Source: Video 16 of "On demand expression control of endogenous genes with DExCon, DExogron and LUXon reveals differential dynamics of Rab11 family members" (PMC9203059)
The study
The authors use CRISPR knock-in in A2780 human ovarian cancer cells to put fluorescently tagged Rab11 vesicle-trafficking genes under drug control. In DExCon, the edit blocks normal expression and doxycycline (Dox) switches on the tagged gene. DExogron adds a degron, so auxin (IAA) targets the tagged protein for degradation.

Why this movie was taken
It is a functional test of the edited cells in a 2D scratch assay. Confluent cells were pre-treated for 24 h with or without Dox (250 ng/ml) and IAA (100 µg/ml), scratched, and imaged by Incucyte every 1 h for 24 h under the labelled condition. Side-by-side panels compare control cells, Rab11a/b-edited cells and, per the caption, Rab11a or b shRNA cells; panel sets change during the file, with the clock starting at 0 in the first. Brightfield is merged with mNeonGreen (green; Rab11a in the labelled double lines) and mCherry (red; Rab11b); yellow is both. A software overlay, described as blue, marks the wound area and appears only in some frames.

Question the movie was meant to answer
Does switching Rab11a or Rab11b expression off or on affect how cells close a scratch wound?

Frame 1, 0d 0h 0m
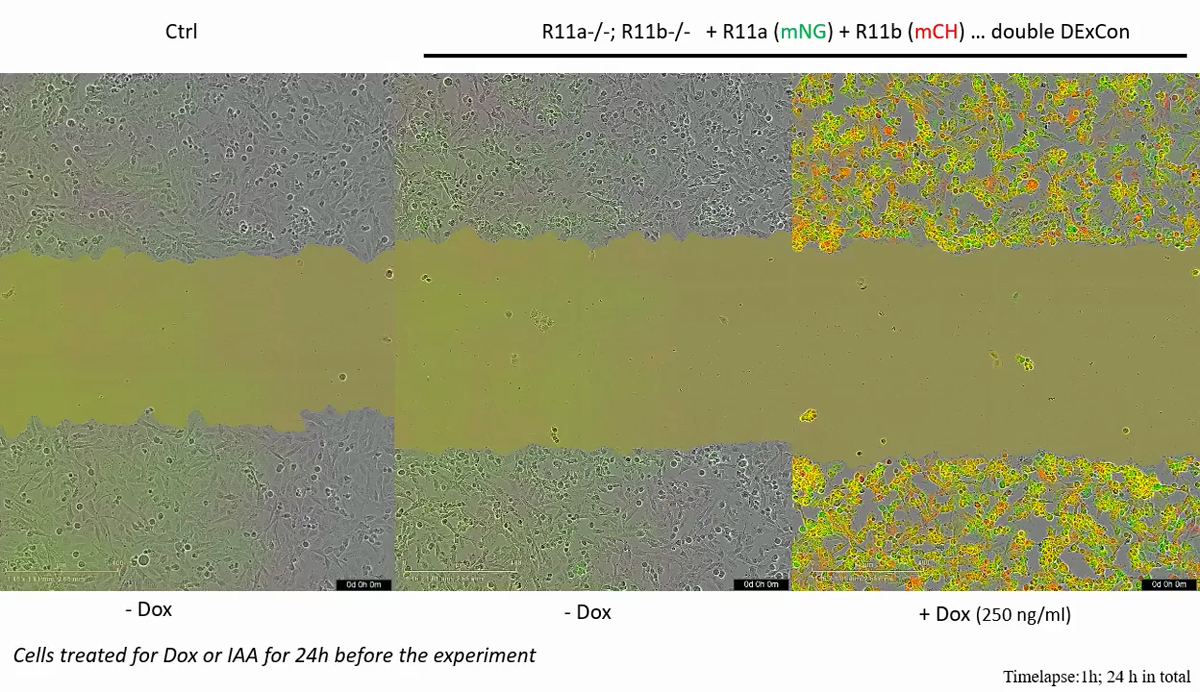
A2780 ovarian cancer cells have just lost a strip of their monolayer, and the cells along both cut edges now face open substrate they can crawl into. Migrating cells generally protrude at the front, grip the substrate through integrins and recycle internalised receptors and membrane to the surface. Rab11a and Rab11b are the related small GTPases that direct much of this traffic through recycling endosomes. The double DExCon edit silences both endogenous genes until Dox drives mNeonGreen-Rab11a and mCherry-Rab11b, so the movie asks whether losing or restoring them changes closure.

After 24 h of pre-treatment the switch is already set. Dox-treated cells carry strong signal from both tags, in ratios that vary from cell to cell, whereas undosed edited cells show almost none; their faint haze also covers the cell-free gap and the control, so it is background. Control cells are mostly elongated and closely packed. The Dox-treated cells look rounder and clumped, with bare patches behind the edge, which could reflect Rab11 overexpression, Dox, or simply uneven seeding or attachment. All wounds are still open, with only a few stranded cells or debris inside, but the control gap starts narrower, so closure must be judged against each starting width.

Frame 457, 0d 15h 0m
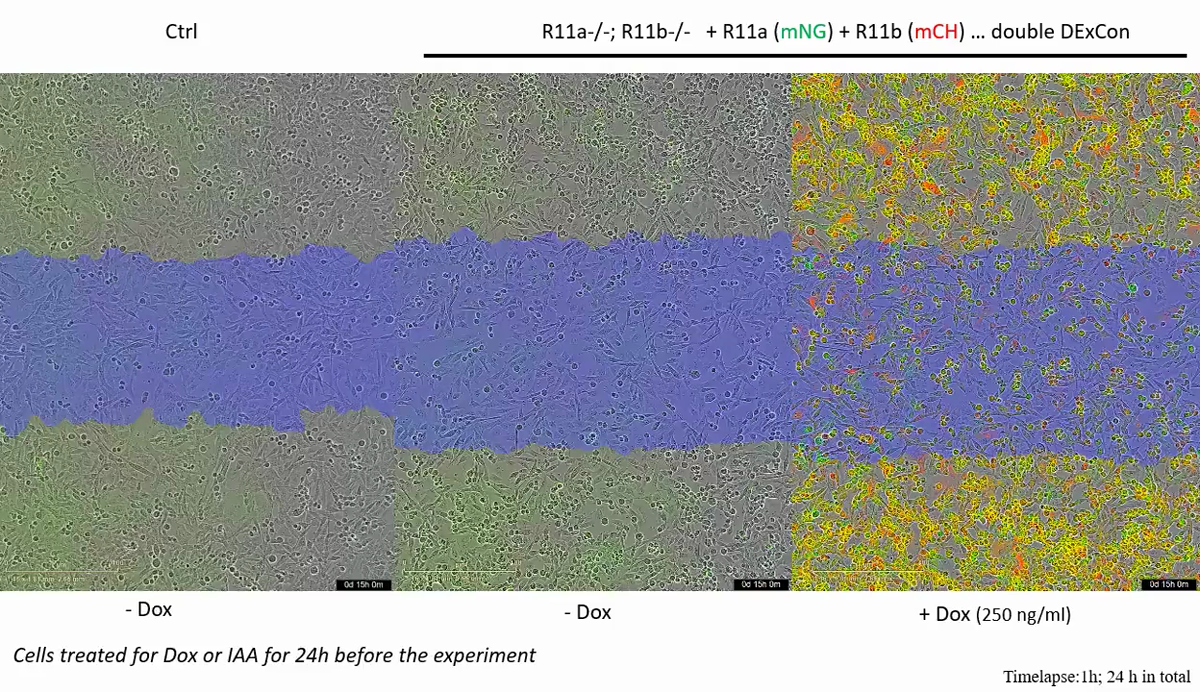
All three populations have refilled their wounds by 15 h, so silencing both Rab11 genes did not stop A2780 cells from migrating. Early on the cells advance from both edges as fairly even fronts, which later turn ragged and meet in bridges. Elongated, loosely packed cells fill the space, which suggests crawling more than division, though division probably contributes.

The control gap closes first, by about 9 h, but it began narrower, and from 1 to 7 h its edges cover about the same ground as those of the undosed edited cells. The two edited wounds start nearly equal and compare better: Dox-treated cells gain about a fifth more ground over those hours and close by about 11 h, while undosed cells slow near the end, still have a central gap at 12 h and close by about 13 h. Because undosed cells keep pace with the control at first, the early difference looks like Dox-treated cells moving fast rather than undosed cells failing. Induced Rab11 may speed receptor recycling to the front, but one field each cannot show this, and Dox itself is uncontrolled here.

The Dox-treated cells spread enough to fill most bare patches within the first hour, then elongate into the wound still carrying both tags, although rounded clusters persist behind the edges.

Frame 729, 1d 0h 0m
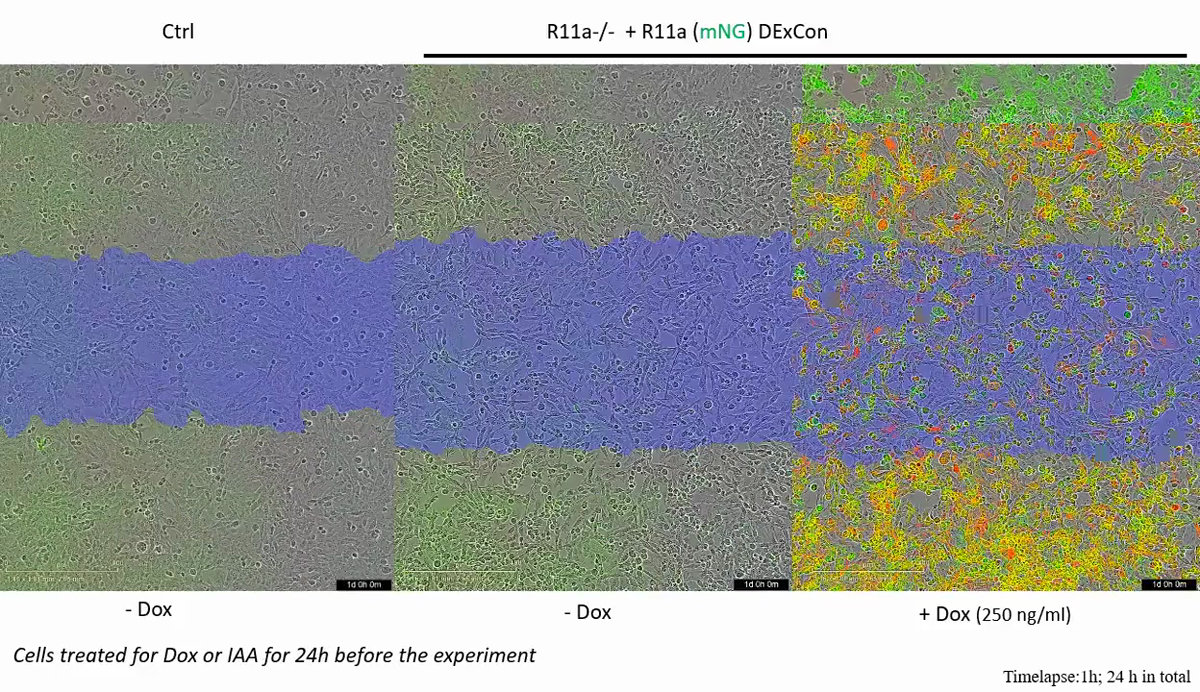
With no free edge left to invade, all three populations shift from closing the wound to filling in the new monolayer. Between 15 h and 24 h no gap reopens, and the healed strips stay covered with elongated cells that rearrange and gradually crowd in, probably by continued crawling plus division. The undosed double-edited cells finish with a continuous sheet too, so losing both Rab11 proteins may at most delay closure.

The Dox-treated cells keep both tags throughout, so expression is sustained. Bright, rounded clusters remain dense behind the original edges but sparse in the healed strip, suggesting that spread cells did most of the colonising.

At the end the next experiment begins to replace this one: in its exposed strip, Dox-treated Rab11a-only cells show mNeonGreen without mCherry, as expected. That is a different line, not loss of Rab11b.

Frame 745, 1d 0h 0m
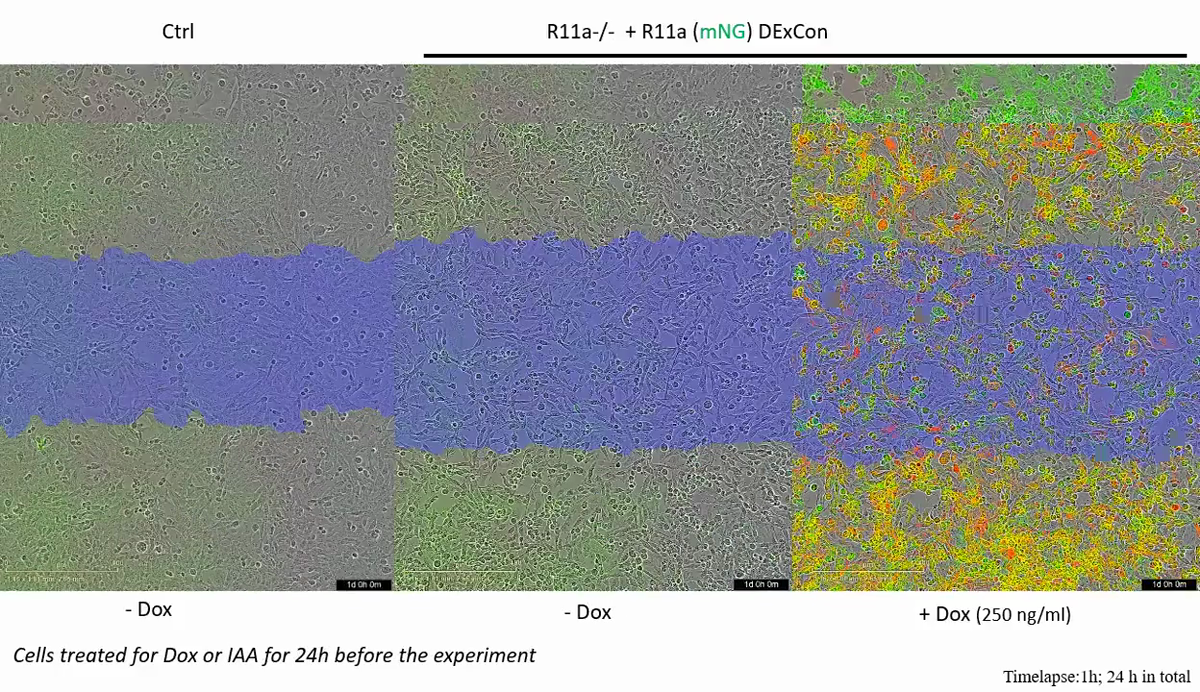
The cells do not visibly change here: the clock stays at 24 h and every cell keeps its place, so this is the same endpoint held on screen and says nothing new about migration or Rab11 turnover. The wound marking covers ground that all three populations have already recolonised, so it shows where the scratch was rather than a gap still open. Within it, the control cells lie elongated and overlapping in varied directions, with a few small cell-poor patches between them, so the new sheet is still less even than the older monolayer.

One caution on my last note: the overlay may hide weak mNeonGreen-Rab11a and mCherry-Rab11b, so the sparse signal in the healed strip need not mean that the colonising cells express less. The Rab11a-only label so far applies just to the exposed top strip; the cells below carrying both tags still belong to the double-edited line.

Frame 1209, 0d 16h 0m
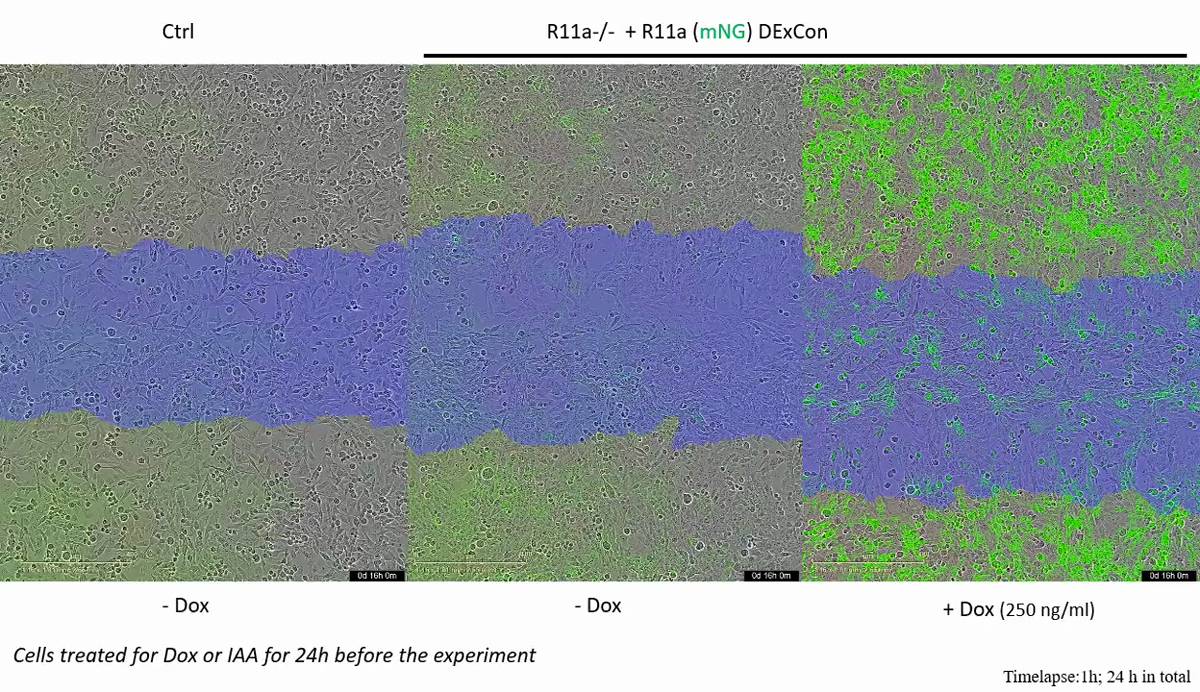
A2780 cells of the Rab11a-only line close their wounds without Rab11a being switched on. This is a separate experiment with the clock restarted, not the double-edited wounds reopening. Both edges advance steadily from 3 to 8 h. The control wound, again narrower at the start, is closed by 8 h, while both edited wounds keep thin, bridged gaps that close by about 9 h.

Undosed edited cells are not slow: from 1 to 7 h their fronts gain about a sixth more ground than the control's, so its earlier closure reflects its narrower start. Dox-treated cells gain about a seventh more again from a slightly wider wound, too little to call from one field each. Their endogenous Rab11b should be intact and may cover the recycling needed for crawling, which would fit a smaller difference than in the double-edited line.

From 10 to 16 h, cells settle into the new sheet. In the undosed line many elongated cells lie along the healed strip. Dox-treated cells carry mNeonGreen-Rab11a without mCherry, and signal in the strip becomes more extensive, probably as expressing cells move in, crowd or divide.

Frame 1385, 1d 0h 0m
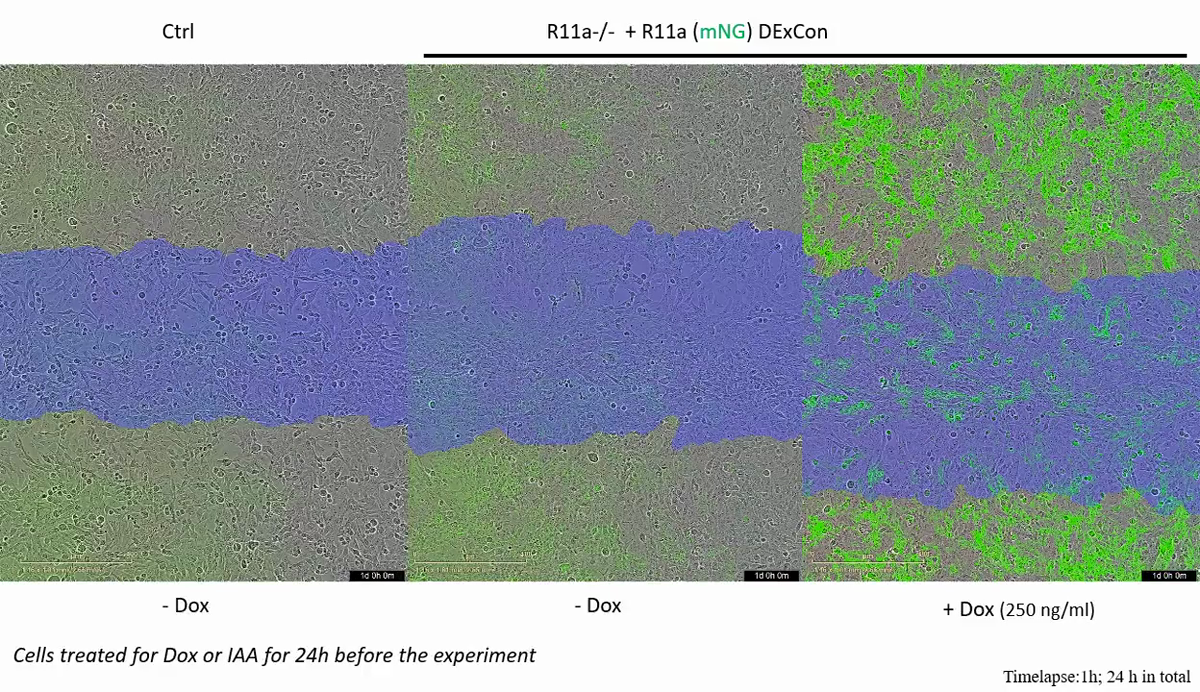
With closure finished, the Rab11a-only cells spend these last eight hours rearranging within a continuous sheet. No gap reopens in any population, and the undosed edited cells still cover their strip, so they hold the new monolayer without induced Rab11a, probably helped by intact Rab11b. Individual cells keep shifting, so contact has not stopped them crawling.

Conspicuous rounded cells become fewer, most clearly in the Dox-treated cells but also in the undosed ones. Rounded cells can be dividing, dying or poorly attached, so this could mean spreading or slower division as space fills; a small focus change could contribute.

Dox-treated cells keep strong mNeonGreen-Rab11a, so induction is sustained, and signal in the strip still expands after 16 h, but slowly, by about a quarter in area by 24 h. It stays patchy, with elongated positive cells along the middle of the healed strip. Dim patches also persist just behind the original edge, outside the overlay, so uneven expression or thin, spread cells probably contribute, not masking alone.

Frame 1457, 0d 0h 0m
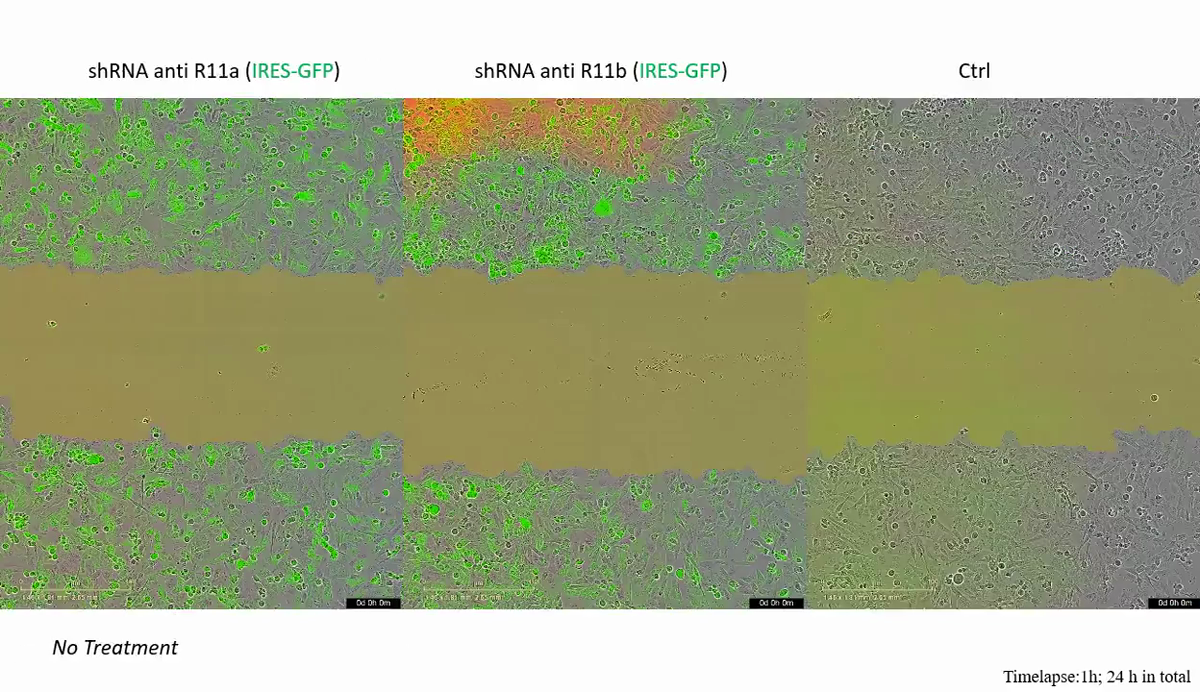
A2780 cells now face fresh wounds in a third panel set, with Rab11a or Rab11b targeted by shRNA instead of gene editing; the healed Rab11a-only sheets have not reopened. shRNA directs breakdown of the target mRNA, so some protein usually remains, whereas undosed DExCon cells should make almost none. Without Dox here, this comparison also avoids the drug confound. The control is not a new one: it is the same field of cells shown beside the first double-edited set, so those two sets were probably run together and share a single control.

The green-channel signal has changed meaning: GFP marks cells expressing the shRNA vector, not Rab11 itself. It is bright in some cells and weak or undetectable in neighbours, so knockdown is probably uneven and poorly silenced cells could help close the gap. The broad mCherry-channel haze above the Rab11b-shRNA wound crosses many cells and is probably background, not mCherry-Rab11b.

No front has advanced yet; the gaps hold only debris and stray cells. Rab11a-shRNA and control wounds start similarly wide, but the Rab11b-shRNA wound is wider, with rounded, clumped cells along part of its upper edge, so later closure alone would not prove slower migration.

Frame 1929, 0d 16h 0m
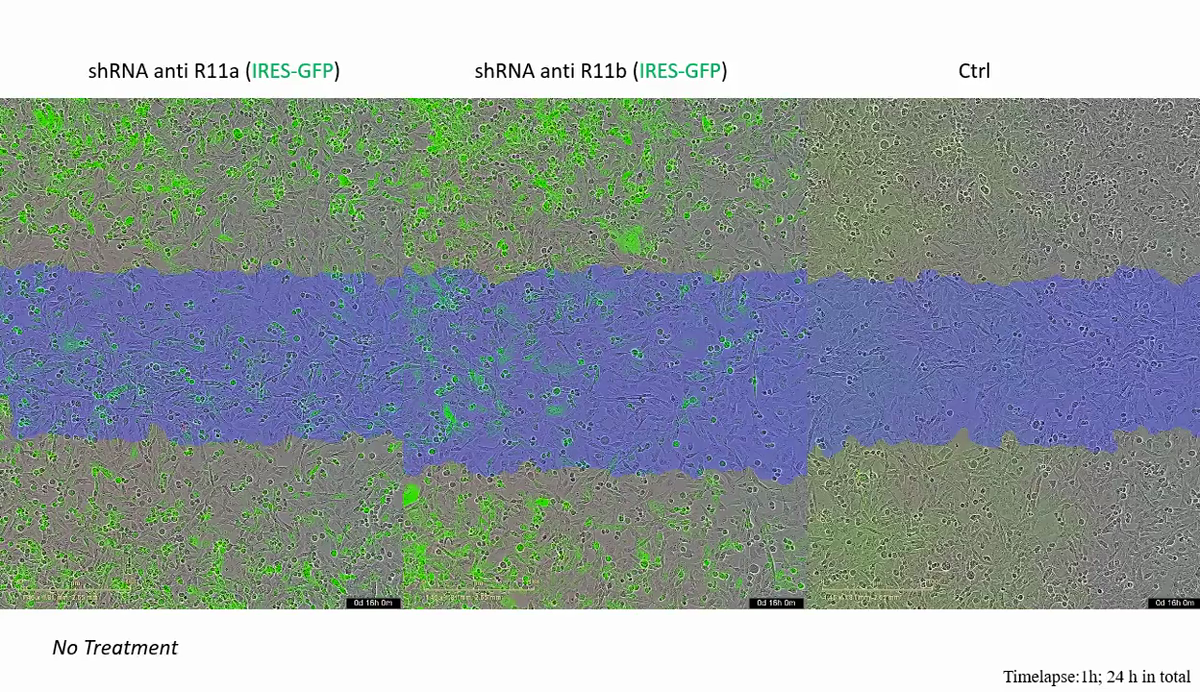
A2780 cells with Rab11a or Rab11b knockdown close their wounds about as effectively as controls. Both edges advance quickly through 8 h, when the Rab11b-shRNA wound keeps the widest gap, but it also started widest; all three populations have crossed roughly equal ground by 5 and 8 h, and all gaps are closed by 10 h. One field each gives no clear sign of slower crawling. Residual protein or compensation between the two Rab11s may sustain enough recycling.

GFP-positive cells appear in the advancing fronts and healed strips, so vector-expressing cells can take part. Many colonisers look weak or negative, although the overlay may mask dim GFP, so poorly silenced cells could still carry much of the closure.

The clumped cells at the Rab11b-shRNA edge largely disperse by 5 h. The mCherry-channel haze vanishes by then while its cells remain, supporting background. From 10 to 16 h, elongated cells fill the sparse middle and more rounded cells appear there, probably through continued crawling with some division.

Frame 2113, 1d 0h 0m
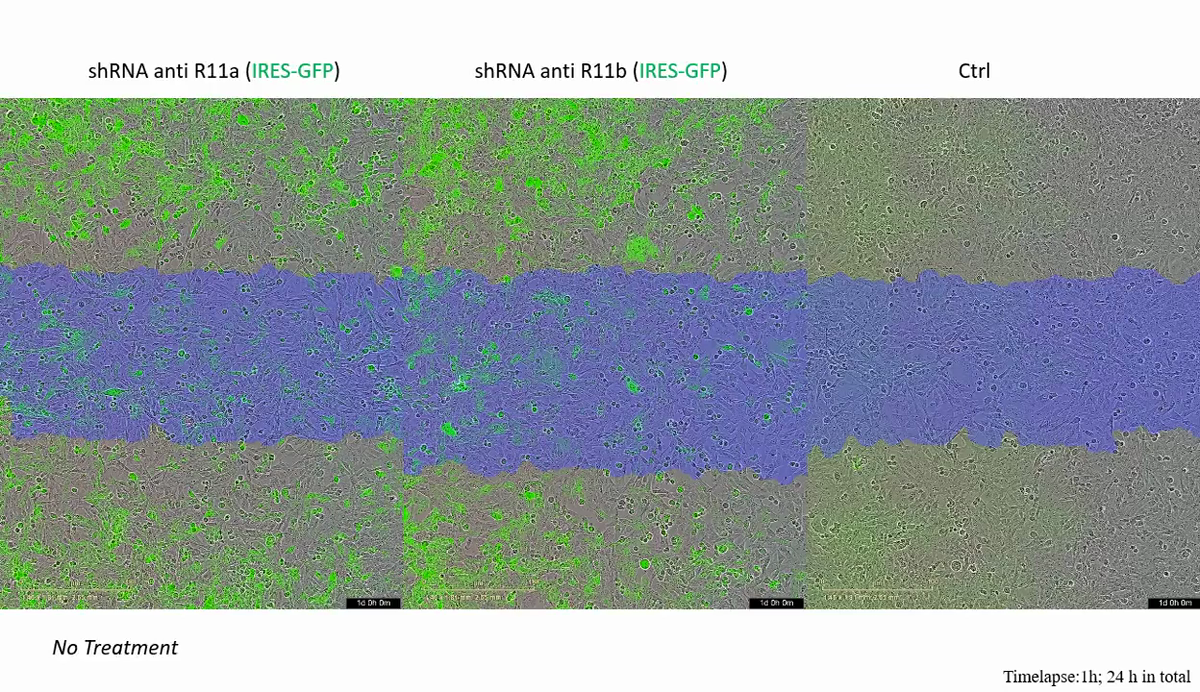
With both gaps and the control closed, knockdown and control A2780 cells spend the last eight hours settling into continuous sheets. No gap reopens, so Rab11a- or Rab11b-shRNA cells can hold the new monolayer, at least with whatever Rab11 remains.

Conspicuous rounded cells become fewer while flattened, elongated cells fill the view. Controls show this too, so it probably reflects spreading or less frequent division as space fills, rather than knockdown; a focus change could contribute.

GFP stays strong but mosaic. Behind the upper edges it spreads from compact spots into a more continuous mesh, probably as vector-expressing cells flatten, with some division or GFP accumulation possible. It remains sparser in the healed strips. One broad GFP-positive patch near the upper Rab11b-shRNA edge barely moves, perhaps a very large cell or tight cluster.

Across the three sets so far, the double-edited line shows the largest gain with Dox, while its undosed cells, like the knockdowns, kept pace at first with the control they share. They slowed only late in closure. This hints at most weakly that Rab11a and Rab11b compensate for each other, and single fields cannot establish it.

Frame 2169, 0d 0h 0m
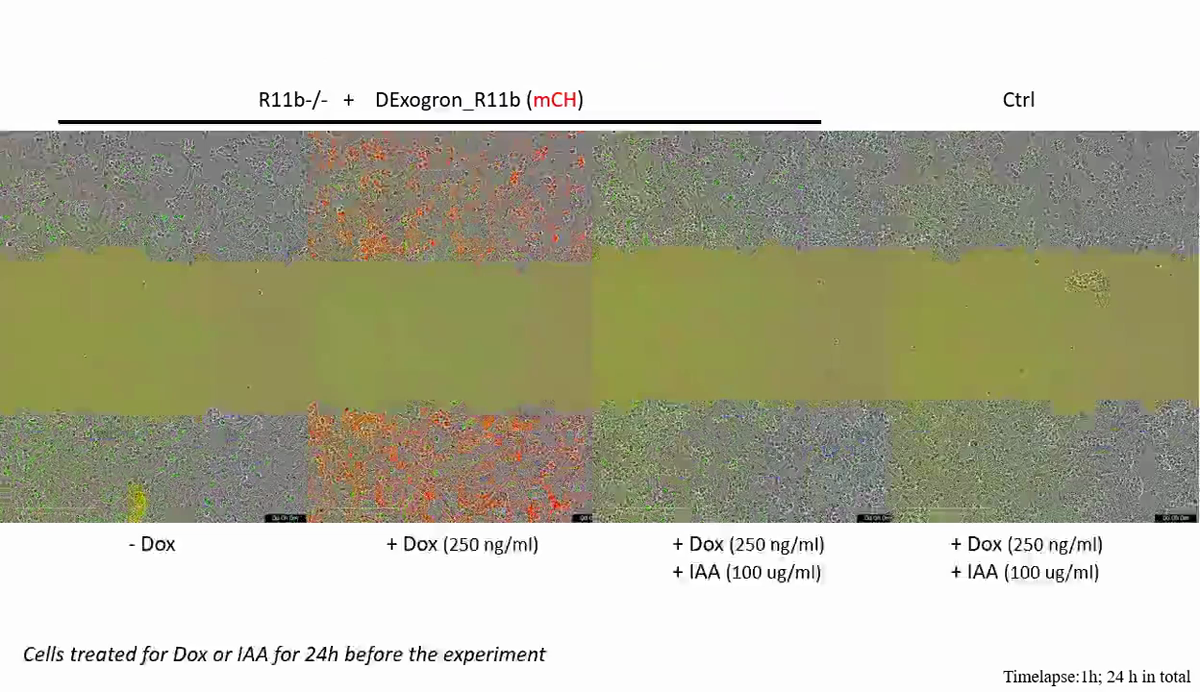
A2780 cells begin a fourth, separate wound experiment in which Rab11b is controlled at two steps: Dox switches on its synthesis and IAA drives its destruction. In general, auxin brings a degron-tagged protein to a ubiquitin ligase, which marks it for the proteasome. After 24 h of treatment both switches appear to work: mCherry-Rab11b is strong but mosaic in cells given Dox alone, and undetectable without Dox or with Dox plus IAA. Dox should still induce synthesis in the last case, so degradation probably keeps pace, although a dim remnant could escape this imaging.

This design answers some earlier concerns. The control also receives Dox and IAA, so drug effects are matched in that pair, and all four wounds start at fairly similar widths. Rab11a is presumably intact and could compensate.

No front has advanced yet. A patch of apparently stranded cells lies inside the control gap and could help close it locally if they attach.

